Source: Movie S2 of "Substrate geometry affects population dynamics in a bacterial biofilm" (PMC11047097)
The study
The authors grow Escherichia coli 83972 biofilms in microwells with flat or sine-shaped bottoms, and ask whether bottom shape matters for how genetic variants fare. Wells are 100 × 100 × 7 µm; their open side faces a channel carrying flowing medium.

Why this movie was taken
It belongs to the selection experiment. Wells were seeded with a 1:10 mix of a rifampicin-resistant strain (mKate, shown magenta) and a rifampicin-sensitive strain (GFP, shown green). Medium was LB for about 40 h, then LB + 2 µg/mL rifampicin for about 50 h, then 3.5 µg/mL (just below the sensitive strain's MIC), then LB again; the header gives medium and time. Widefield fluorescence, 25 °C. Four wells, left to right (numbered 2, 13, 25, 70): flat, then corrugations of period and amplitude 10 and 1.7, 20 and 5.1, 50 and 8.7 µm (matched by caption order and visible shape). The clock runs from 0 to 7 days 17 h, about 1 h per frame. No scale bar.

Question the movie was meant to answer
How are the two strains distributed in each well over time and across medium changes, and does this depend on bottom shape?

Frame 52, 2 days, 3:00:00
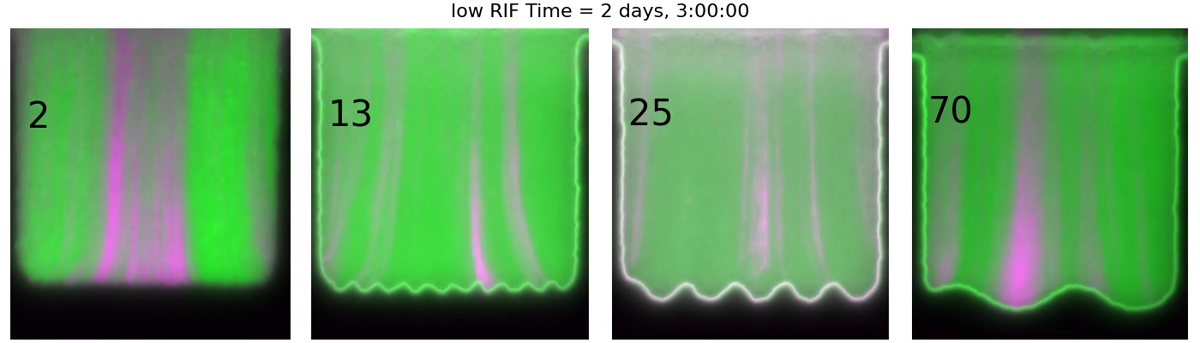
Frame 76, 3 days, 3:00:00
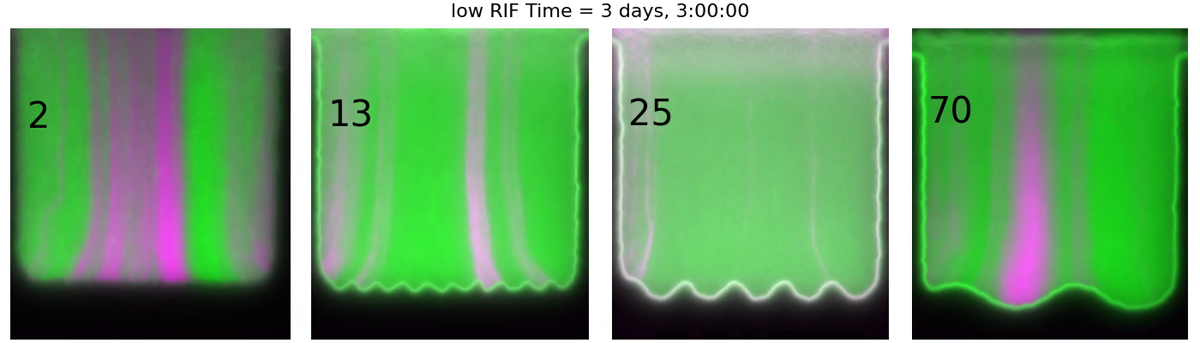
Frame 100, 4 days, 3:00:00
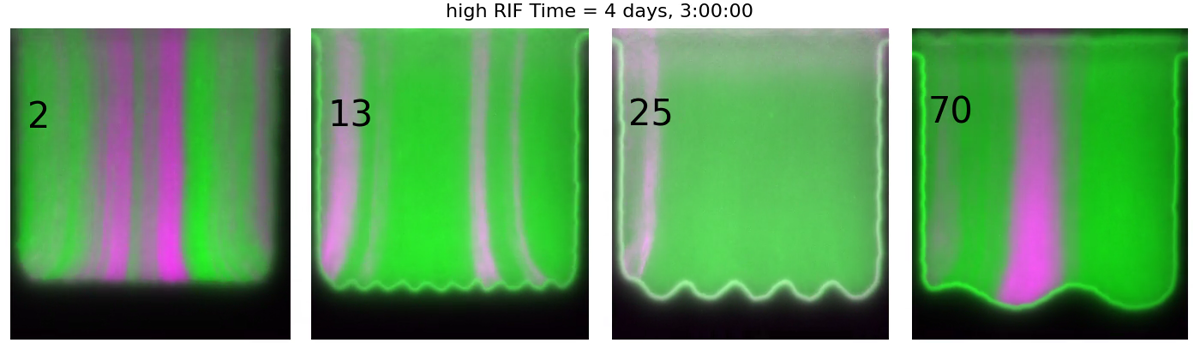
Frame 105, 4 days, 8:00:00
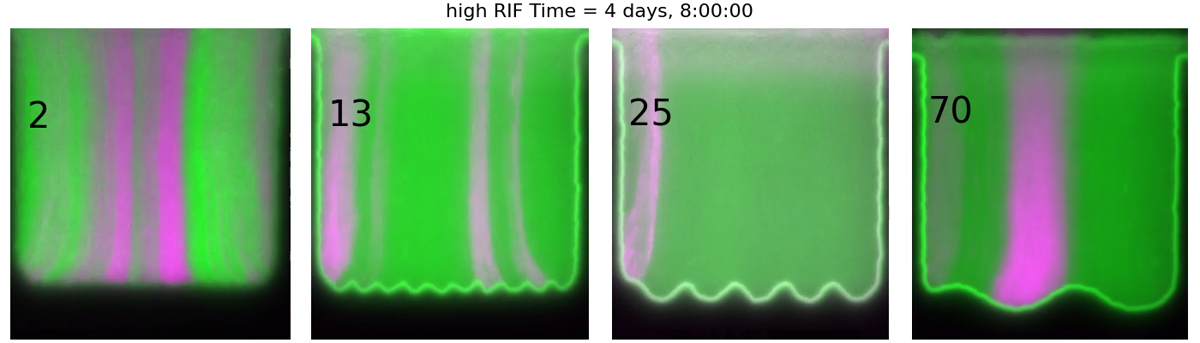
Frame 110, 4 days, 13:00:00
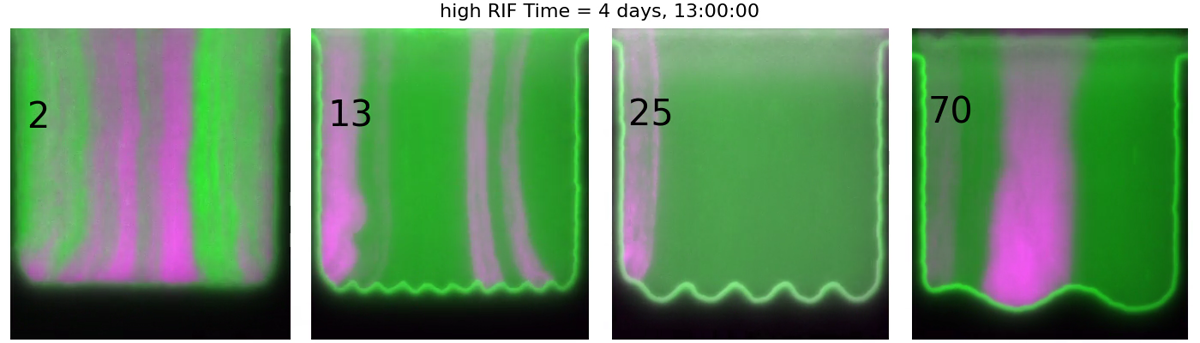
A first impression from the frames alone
Grey lanes may be strains stacked through the 7 µm depth, giving resistant cells a hidden head start in the flat well. Seen: the flat well carries long-lived lanes of intermediate grey signal and pale outer GFP sectors, while most GFP territory in wells 25 and 70 looks pure. Under high rifampicin the pale flat-well sectors break into streaks and turn mKate over a broad front, including at the corners; the dull lane in well 70 also becomes clearly mKate. Widefield imaging sums signal through several cell layers. Inference: the flat well's fast takeover may partly be unmixing from within already mixed sectors, not lateral invasion along a smooth floor. This would be a further confounder for the shape comparison, beyond the visible mKate share.

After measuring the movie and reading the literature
Grey lanes hold both strains; head start limited
Pale and grey bands in these bacterial films hold both strains and become mostly resistant sooner under strong antibiotic, but in equal-gain tests this lead is largely the share of resistant cells already there, and only three places, all beside side walls, redden from the side away from the main visible resistant lane.

What fails comes first. Confocal sections, the only test of strains stacked through the depth, cannot be run on this movie. The timing advantage of mixed floor is mostly a head start: in 8 of 8 same-well, distance-matched pairs mixed floor reaches 50% resistant first, but for an equal gain in resistant share it leads in only 5 of 8, and on a logit scale 4 of 8.

What is seen. Grey and pale bands are real mixtures. In the flat well the two colours trade off at near-constant summed signal, and fine streaks are bright in one colour where dim in the other; pure GFP areas lack this. Frame-by-frame rescaling makes purity hard to judge by eye. Mixed floor is not special to the flat well: 49% of its floor, against 34%, 28% and 6% in wells 13, 70 and 25.

In 20 h of strong drug 55-82% of mixed floor pixels became mostly resistant, against 0-8% of pure ones; at low drug 0-7% and 0%. In drug-free S1 wells 0-37% of mixed pixels also changed sides in 20 h, so a change alone is not proof of selection.

How they convert. Seven of ten mixed blocks redden outward from the nearest visible resistant lane, as the paper's sideways spread would give. Three do not: the flat well's left corner, its inner right sector and well 70's dull lane redden from the wall side. In the flat well separate wedges appear at both corners, then a bright layer runs along the floor and rises; the right wall had shown a visible resistant patch earlier. Uniform unmixing inside each column does not fit: the share hardly moves for ten hours, then jumps in the flat well as fast as a visible front. Only the dull lane has a tempo that in-place selection would give.

My reading, at about 60%, is that floor spread from visible lanes dominates and resident resistant cells near the walls add starting points. The cause is untested and rests on one movie with one flat well. A bias special to flat wells is not supported: hidden resistant share is similar in flat and well 13.

The paper reports non-monoclonal sectors and scores the drug experiment by majority colour. Its Figs. 4, S8, S9, S10 and S11 do not link mixed lanes to takeover. What remains new is small: an order of conversion in three wells and three wall-side starts.

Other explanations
1. One strain with weak reporter: ~5%. Both channels would fall together; R+G is near constant and streaks anticorrelate.

2. In-plane blur or haze only: ~5%. Most borders are sharper than the pale sectors are wide; one 14 µm edge in well 70 is itself mixed or blurred.

3. Spread only from visible red lanes: ~25%, raised. Fits 7 of 10 mixed blocks, and the right-wall start in the flat well may be a visible wall lane. Fails for the flat left corner and the well 70 dull lane.

4. In-place logistic selection in each column: ~10%. A plateau then a jump speaks against it; the dull lane alone has the right maximum slope, and a drug lag could mimic the plateau.

5. Threshold effect (starting at 0.3 is nearer 0.5 than starting at 0.02): accounts for most or all of the timing difference, since the lead falls from 8/8 to 5/8 and 4/8.

6. Scaling or GFP dimming: real, but R alone with fixed end members still rises in the flat pale floor, 0.23->0.86, 0.18->0.95, 0.34->0.95 (f96-116).

7. z-stacking versus thin in-plane threads: cannot tell.

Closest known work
Nearest: PMC11047097 (source, opened). Same wells, mixed sectors and sideways floor spread. Left as new: in this one movie, mixed floor reaches mKate majority before distance-matched pure floor (8 of 8 pairs, largely a head start), and 3 of 10 mixed blocks redden from the wall side.

PMC13674858 (opened, passages): monolayer microchannels, two E. coli populations in lanes, boundary moves in jumps by inter-lane invasion. Same: stable lanes then invasion. Differs: 2D simulation, no drug, no mixed columns.

PMC10958774 (opened, passages): two-colour mixing in 3D E. coli colonies by confocal; neutral, no drug or wells.

PMC9128571 (opened, passages): resistant vs sensitive E. coli biofilms under ciprofloxacin by confocal; no lane-level prediction in the passages read.

PMC10718426: search abstract only. Seven searches found nothing on buried strains predicting takeover; titles and abstracts of open papers only.

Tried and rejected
Head-start-free timing: 5 of 8 and 4 of 8 same-well pairs, so no evidence that mixed floor gains resistant share faster. Across-well pairs (33/33, then 22 of 33 and 19 of 33) are not used as evidence because wells differ in shape and front timing. First block run miscounted wall glow as red in wells 2 and 25, corrected in a check.

Whole-floor correlations: flat well -0.36 (share) and +0.19 (distance); wells 13 and 70 both strong (share -0.86, -0.83; distance 0.79, 0.85); well 25 distance only, with the wall-glow fault.

Higher strip: lead less clear, and in well 13 pure floor there converts as early as mixed in some bins. Logit tempo: against uniform unmixing. S4B vs 4E: not significant. S1: mixed fraction overlaps between flat and corrugated; 0-37% of mixed px became mKate-majority in 20 h with no drug at all, so conversion alone is not specific to drug; strips for wells 71 and 91 were misplaced. Header timing by pixel change: uninformative.

